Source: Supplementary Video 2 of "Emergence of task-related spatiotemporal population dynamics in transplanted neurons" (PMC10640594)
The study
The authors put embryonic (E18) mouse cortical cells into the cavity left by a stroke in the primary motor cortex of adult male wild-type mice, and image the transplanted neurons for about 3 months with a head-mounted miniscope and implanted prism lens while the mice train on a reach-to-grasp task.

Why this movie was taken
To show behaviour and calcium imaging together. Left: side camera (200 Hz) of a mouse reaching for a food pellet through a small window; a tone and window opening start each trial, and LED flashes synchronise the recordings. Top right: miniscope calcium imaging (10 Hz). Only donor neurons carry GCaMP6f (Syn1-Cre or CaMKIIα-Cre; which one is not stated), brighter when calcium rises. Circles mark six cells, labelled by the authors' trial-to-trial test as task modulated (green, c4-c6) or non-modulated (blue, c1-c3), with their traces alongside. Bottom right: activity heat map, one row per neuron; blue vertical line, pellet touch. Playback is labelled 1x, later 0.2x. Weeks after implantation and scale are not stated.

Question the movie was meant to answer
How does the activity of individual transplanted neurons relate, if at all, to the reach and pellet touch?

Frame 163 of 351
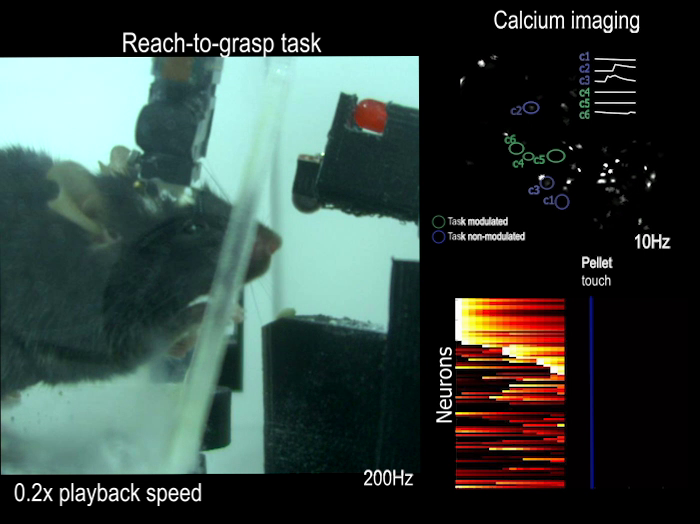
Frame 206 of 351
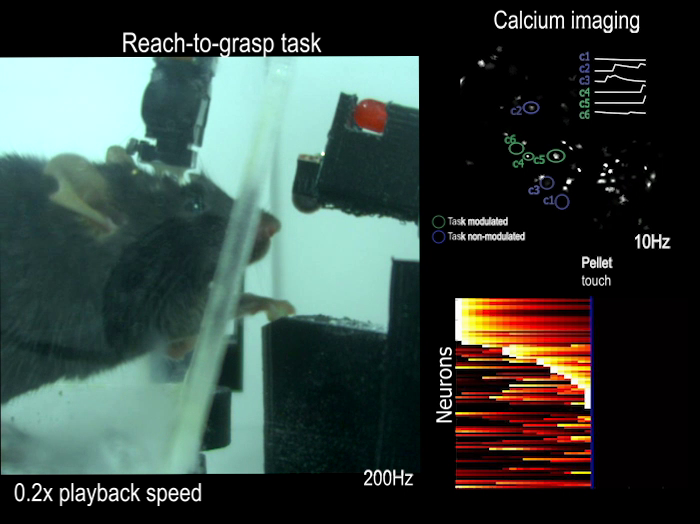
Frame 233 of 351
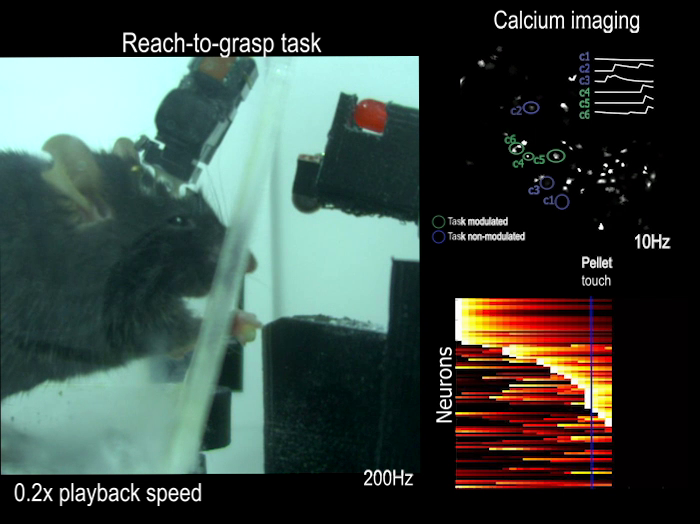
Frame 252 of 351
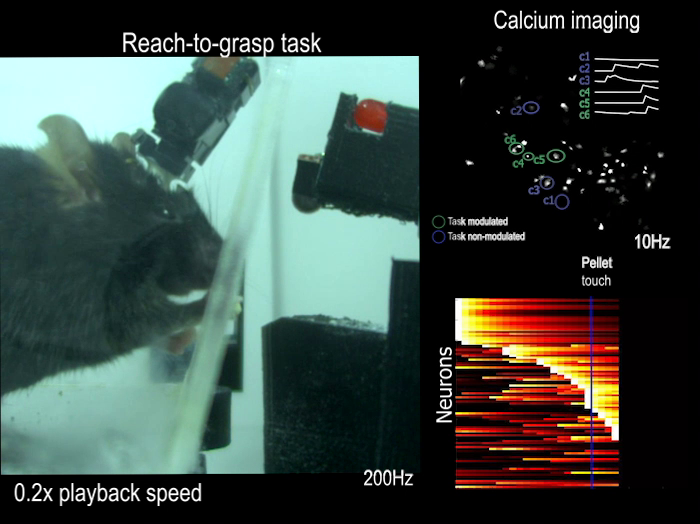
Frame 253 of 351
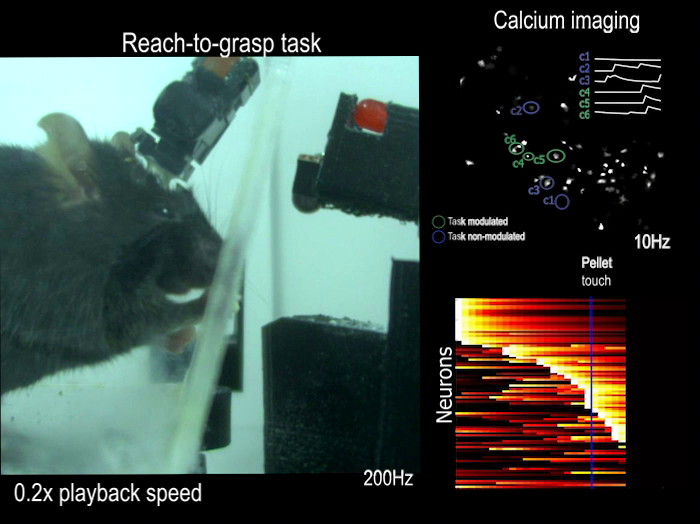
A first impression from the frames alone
The largest shared peak falls in the sample ending at touch, and peaking then collapses in the next sample. About a tenth of the rows first peak in the single 0.1 s sample ending at the touch line. The next sample adds only a thin group of about 2-3%. Sorting makes a diagonal but cannot make many rows share one sample. GCaMP6f lags spiking, so a contact-driven volley should peak at or after touch. The observed order instead suggests the cohort fired during late limb extension, driven by host motor signals, efference copy or proprioception, and that contact itself recruited few new peaks. This is one trial, and a one-sample synchronisation error would reverse the reading.

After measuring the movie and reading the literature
Graft cells co-fire near touch; order unresolved
In one filmed reach, 10 of about 95 transplanted neurons peak in the same 0.1-second sample next to pellet touch, but the movie cannot say whether this came before or at contact, and the paper already reports such co-firing around touch.

The deciding tests could not be run: there is one trial, no missed-pellet reach and no raw synchronised data. What follows concerns 10 of about 95 plotted neurons in one reach.

In that reach a block of transplanted neurons peaks together beside the pellet-touch line. The block is real in the pixels. Digitising the heat map gave ten first peaks in the sample ending at the line and two in the next. Among 64 rows with a peak inside the window, ten in any one column is unlikely under a uniform null (P=0.0008) and smoothed rates (P=0.006-0.038). Shuffling all events agrees (P=0.009), but a strict event threshold does not (P=0.16). In Video 1 none of 183 windows reached that share, although its larger cell number makes it a weak control; Video 3 has too few cells to use.

The rest of the claim is weaker. The drop to two is not itself unusual (P=0.20-0.40), and new peaks rebound to four and seven. Seventeen rows peak in the four samples up to the line and sixteen in the four after it. The period after contact is not silent.

The order rests on one sample. In the side view the paw is above the pellet at frame 201 and covers it at 202; the cohort column is drawn from 203 to 212. On screen the event coincides with first contact. The panels also run on unequal clocks, refreshing every 10, 9 and 15 frames. The traces of c4-c6 jump 13-15 frames before their best-matching heat-map rows, but near-equal matches exist and one would cut that to about four frames, so the offset is not settled.

The argument from slow GCaMP6f does not hold as stated. The paper used CaImAn denoising with a deconvolution model, and most rows rise in a step and decay smoothly. I infer that plotted peaks mark modelled events.

The source paper already describes single-trial co-firing associated with touch and plots it. By eye, its late-graft example has a near-vertical group roughly half a second before touch, and the healthy example also peaks largely before touch. Activity before contact is therefore in print, though not counted. Work on intact mice at the same imaging rate warns that reach and grasp cannot be well separated by calcium. Fig. 3 was read only as text.

Seen: co-firing of ten cells near touch. Untested: whether it precedes contact, whether it recurs, and whether motor commands or limb feedback drive it. Aligning many trials to lift and contact, with missed pellets, would settle it.

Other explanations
1. Reader's view: the 10/95 fired during late extension from host motor, efference or proprioceptive input, and contact recruited few. For: the cohort lies left of the line; Fig. 2c (late, single trial) shows a near-vertical group roughly 0.5 s before touch and the healthy example peaks largely before touch (by eye); c4 and c5 light before visible contact in traces and field. Against: one-sample margin, unequal panel clocks, on-screen coincidence with contact. Pre-touch firing as such about 45%; source of drive untested. 'Contact recruited few' about 10%: 16 peaks in the four samples after the line, against 17 up to it.
2. Contact-driven volley placed one column early by plotting or binning. For: contact visible at 202, column drawn 203-212. Against: LED synchronisation; it needs recruitment within about one sample. About 25%.
3. Spontaneous burst coinciding with touch by chance. For: early grafts co-fire outside the task (Fig. 4b); strict-threshold P=0.16; one trial only. Against: 0/183 windows in Video 1, a weak control (larger cell number, different segmentation). About 20%.
4. Motion or neuropil artefact. For: the head moves during a reach. Against: the field looks like denoised components, and 81/95 rows show no rise above 0.15 in that sample. Raw frames were not available. About 10%.

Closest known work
Nearest: PMC10640594 (opened), the source. Same grafts, same plot type, co-firing around touch. Left as new: only the count (10/95 in one sample, one trial), not an order or a mechanism.
PMC13379984 (opened, passages): intact mice, reach-to-grasp, 10 Hz miniscope imaging of M1 projection neurons; states that calcium signals limit separating reach from grasp within hundreds of milliseconds, the limit met here; no graft.
PMC13331482 and PMC12885482 (opened, passages): intact mouse sensorimotor cortex in reach-to-grasp with touch sensors; in PMC13331482 a mostly overlapping set of cells is modulated for cue, lift or contact; no graft.
PMC10175564 (opened, passages): corticospinal activity timed to precise forelimb movement; no graft.
PMC9792589 (abstract only): implanted human organoids respond to visual stimuli; no movement.
PMC4749564 (abstract only): cortex needed for mouse prehension; no graft.

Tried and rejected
Sorting alone as the cause: unlikely, most shuffles rarely give ten in one column, though the strict-threshold shuffle does not exclude chance (P=0.16). Display saturation: the ten rows jump to 0.96-0.99 and then decline. Heat-map ticks to settle the plotting convention: too faint. Playback mismatch between behaviour and heat map: rejected, both scale 6.0x. Post-contact silence: not supported, rebound to 4 and 7. Trace-to-row matching as proof of a fixed panel offset: not firm, near-equal alternatives. Video 3 as baseline: too few cells; Video 1: weak control. True reach duration: not recoverable without file frame rate.

